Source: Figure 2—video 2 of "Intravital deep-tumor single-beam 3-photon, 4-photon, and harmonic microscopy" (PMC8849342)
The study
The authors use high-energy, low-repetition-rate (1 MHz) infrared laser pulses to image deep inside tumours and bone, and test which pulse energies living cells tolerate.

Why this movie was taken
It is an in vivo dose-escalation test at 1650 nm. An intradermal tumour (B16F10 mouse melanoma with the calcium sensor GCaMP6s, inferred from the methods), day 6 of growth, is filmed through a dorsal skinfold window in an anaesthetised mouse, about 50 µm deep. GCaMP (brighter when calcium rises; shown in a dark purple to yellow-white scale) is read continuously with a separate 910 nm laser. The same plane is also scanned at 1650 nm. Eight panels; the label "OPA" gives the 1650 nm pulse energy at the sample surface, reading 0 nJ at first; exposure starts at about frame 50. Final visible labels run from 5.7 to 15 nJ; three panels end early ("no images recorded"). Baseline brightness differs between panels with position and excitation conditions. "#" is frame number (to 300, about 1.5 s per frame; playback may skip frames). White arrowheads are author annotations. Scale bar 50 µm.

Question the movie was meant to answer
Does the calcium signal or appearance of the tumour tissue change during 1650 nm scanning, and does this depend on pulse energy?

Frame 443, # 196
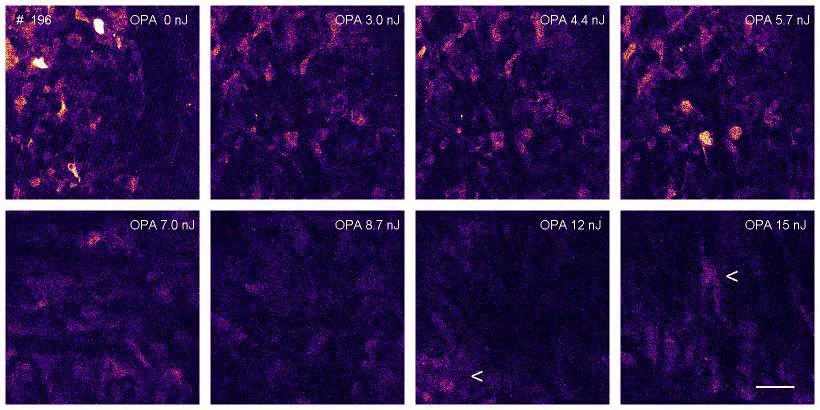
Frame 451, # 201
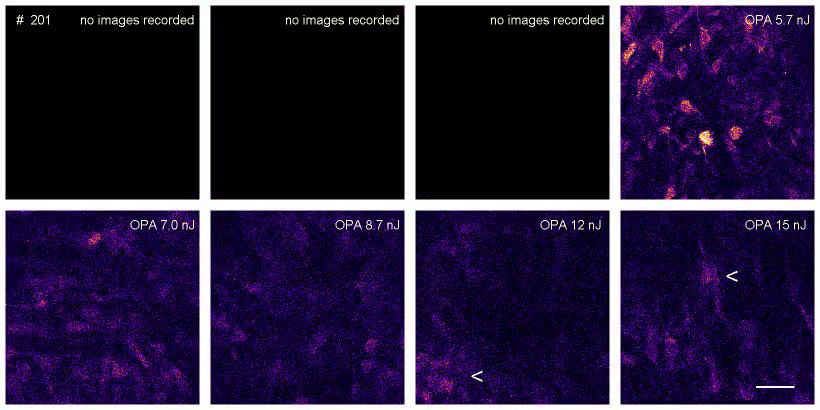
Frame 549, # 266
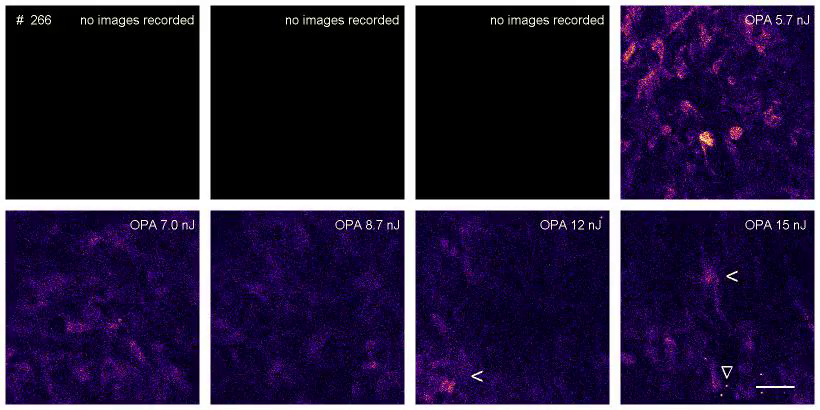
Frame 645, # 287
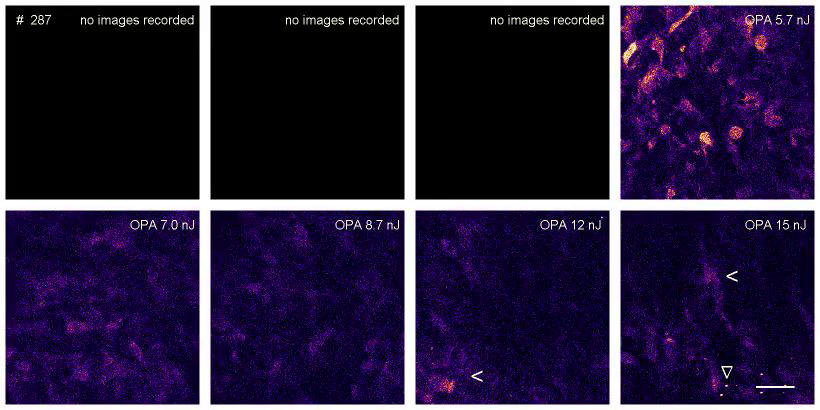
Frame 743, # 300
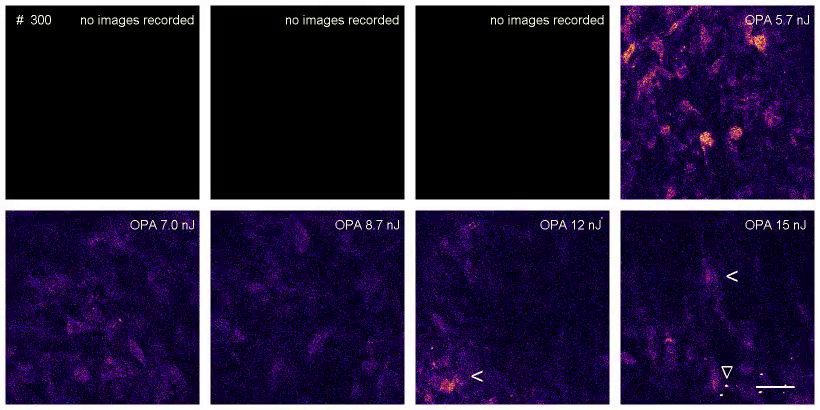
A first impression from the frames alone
Fixed, saturated points appear only after minutes of unchanged 15 nJ scanning. Seen: points much smaller than a cell are faint by about #216-231, one saturates near #251, four are strong by #266, and they hold their places to #300 without a second calcium surge around them. The pulse-energy label stays at 15 nJ, so the delay suggests accumulation rather than an immediate threshold. Inference: seeds such as melanin granules or lipofuscin-like debris absorb, form luminescent products and then absorb more, a self-reinforcing local burn. The early calcium surge and these late points occupy different sites and times, so they may be two separate damage routes: a fast cellular one and a slow one at an absorber.

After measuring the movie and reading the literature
Delayed laser burn marks, already reported by authors
After about four to five and a half minutes of scanning a mouse melanoma at the highest laser energy, six fixed pinpoint bright spots appear in one field; the authors already call such spots burning marks, and what seeds them is untested.

What could not be tested comes first. The 15 nJ field has no 1650 nm-off segment, spectrum, death dye, pigment control or replicate, and the authors state a sample size of one. Cause and mechanism are therefore inferred.

What is seen is solid. In 1 of 8 panels, 6 of 6 traced points about 3 um wide emerge between #211 and #271, about 4-5.5 minutes after exposure began at #51. Four are strong by #251-266; two are still rising near #300. They are fixed (jitter below 0.6 px) in tissue that drifts by no more than 0.1 px, and none has a calcium rise around it. A seventh point grows inside a responding cell, so the points are not strictly cell-free.

Accumulation is the sensible reading: energy is constant and brightness climbs over tens of frames. The 1300 nm companion movie agrees in outline, with no new spots in 4 of 4 fields at 3.6 nJ or below and author-marked spots in 3 of 4 at 3.9 nJ or above. Onset is near #390-400 at 3.9 nJ, #201 at 5.1 nJ and at or before about #100 at 5.9 nJ. This is one field per energy, and the unmarked 4.4 nJ field, with three ambiguous late points, keeps it from being a clean dose series.

Two parts of the first reader's account are weaker. 'Different sites': 5 of 6 points lie in the top 14% of the panel for the early calcium rise; a shifted-pattern test gives p=0.014, on only four usable points. 'Luminescent products': when the 1300 nm beam stops, 3 of 3 author-marked spots lose more than the median bright cell (0.27, 0.28 and 0.46 against 0.60-0.63). Only 2 of 3 exceed the cells' spread, and 5 of 10 unmarked new points at 5.1 nJ persist. So some marks seem lit mainly by the strong pulse, not all, and this is unknown at 1650 nm. Melanin seeds stay open: the paper labels melanin in this cell line, yet the six sites were dim beforehand.

The source paper already reports the finding: calcium induction precedes burning marks, citing this movie, with Figure 2g showing them. Nearest other paper, PMC4208781, describes delayed, cumulative fluorescent spots with carbon particles under repeated multiphoton scanning. Nothing about the finding itself is new. Score low.

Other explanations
(1) Melanin or other absorber seeds with self-reinforcing absorption (first reader): open, about 0.35 as a contributor. For: Figure 2 supplement 1d labels melanin puncta in B16F10 tumoroids under 920 nm, and the Methods mention melanin artefacts, so absorber is present in this line. Against: melanin that is visible at 920 nm should have shown beforehand, yet the six sites are dim at baseline (20-49); similar spots form in brain sections (PMC4208781). Self-reinforcement cannot be tested on a clipped display. No pigment channel here.
(2) Two routes at different SITES: not supported. Times differ, but 5 of 6 sites rank in the top 14% of the panel for the early calcium rise (0.88, 0.56, 0.98, 0.90, 0.86, 0.91). A shifted-constellation test gives p=0.014, but only 4 of 6 sites were usable (2 masked by the scale bar) and it is one field.
(3) Drift, or a particle entering the plane: <0.05. Purely axial shift not fully excluded.
(4) Hot pixel or compression: <0.02 (several points, gradual, author-marked).
(5) GCaMP or dead-cell puncta: <0.05 for the six (no ring signal); likely for some puncta elsewhere, e.g. 5.1 nJ (35,16), which persists with OPA off (233 to 175-185), and for (129,49).
(6) Stalled blood cells or vessel signal: about 0.1. The paper shows stasis at 15 nJ; no vessel channel here.

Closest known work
PMC8849342 (source, opened): same spots and same order, calcium first, burns later. Nothing is left as new for the finding itself.
PMC4208781 (opened), nearest other: repeated multiphoton scanning gives fluorescent spots growing in number and size, first after about 60-100 scans, cumulative at fixed irradiance, rate scaling with power to 3.17, carbon particles up to 0.5 um, also in vivo. Same: delay, accumulation, discrete spots, steep power dependence. Differs: label-free brain imaging in place of 1 MHz pulses in melanoma; its products still fluoresce under a mercury lamp. What would be left as new is only the loss of the 3 marked spots on OPA-off at 1300 nm.
PMC4128758 (opened): optical breakdown with broadband 1-5 ns luminescence; pigmented cells as the photothermal exception.
PMC11466647 (opened): 1650 nm in bone marrow, no photodamage at its settings.
PMC10939229 (opened in part): inline photodamage monitoring.

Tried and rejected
Drift as cause. Nearest-colour intensity, dropped for luminance because chroma subsampling makes values jump. Automatic counts across panels: not specific in bright fields, contaminated by triangle, arrow and scale-bar pixels; the automatic annotation mask in a check failed to flag any, so 6 triangle hits at 5.9 nJ and 1 at 5.1 nJ were removed by hand. First OFF analysis replaced by checks. Self-reinforcement from curve shape: clipped display. 12 nJ spots as a second burnt dose: ambiguous. My earlier wider wording, that burns in general go dark without the strong beam, is withdrawn.

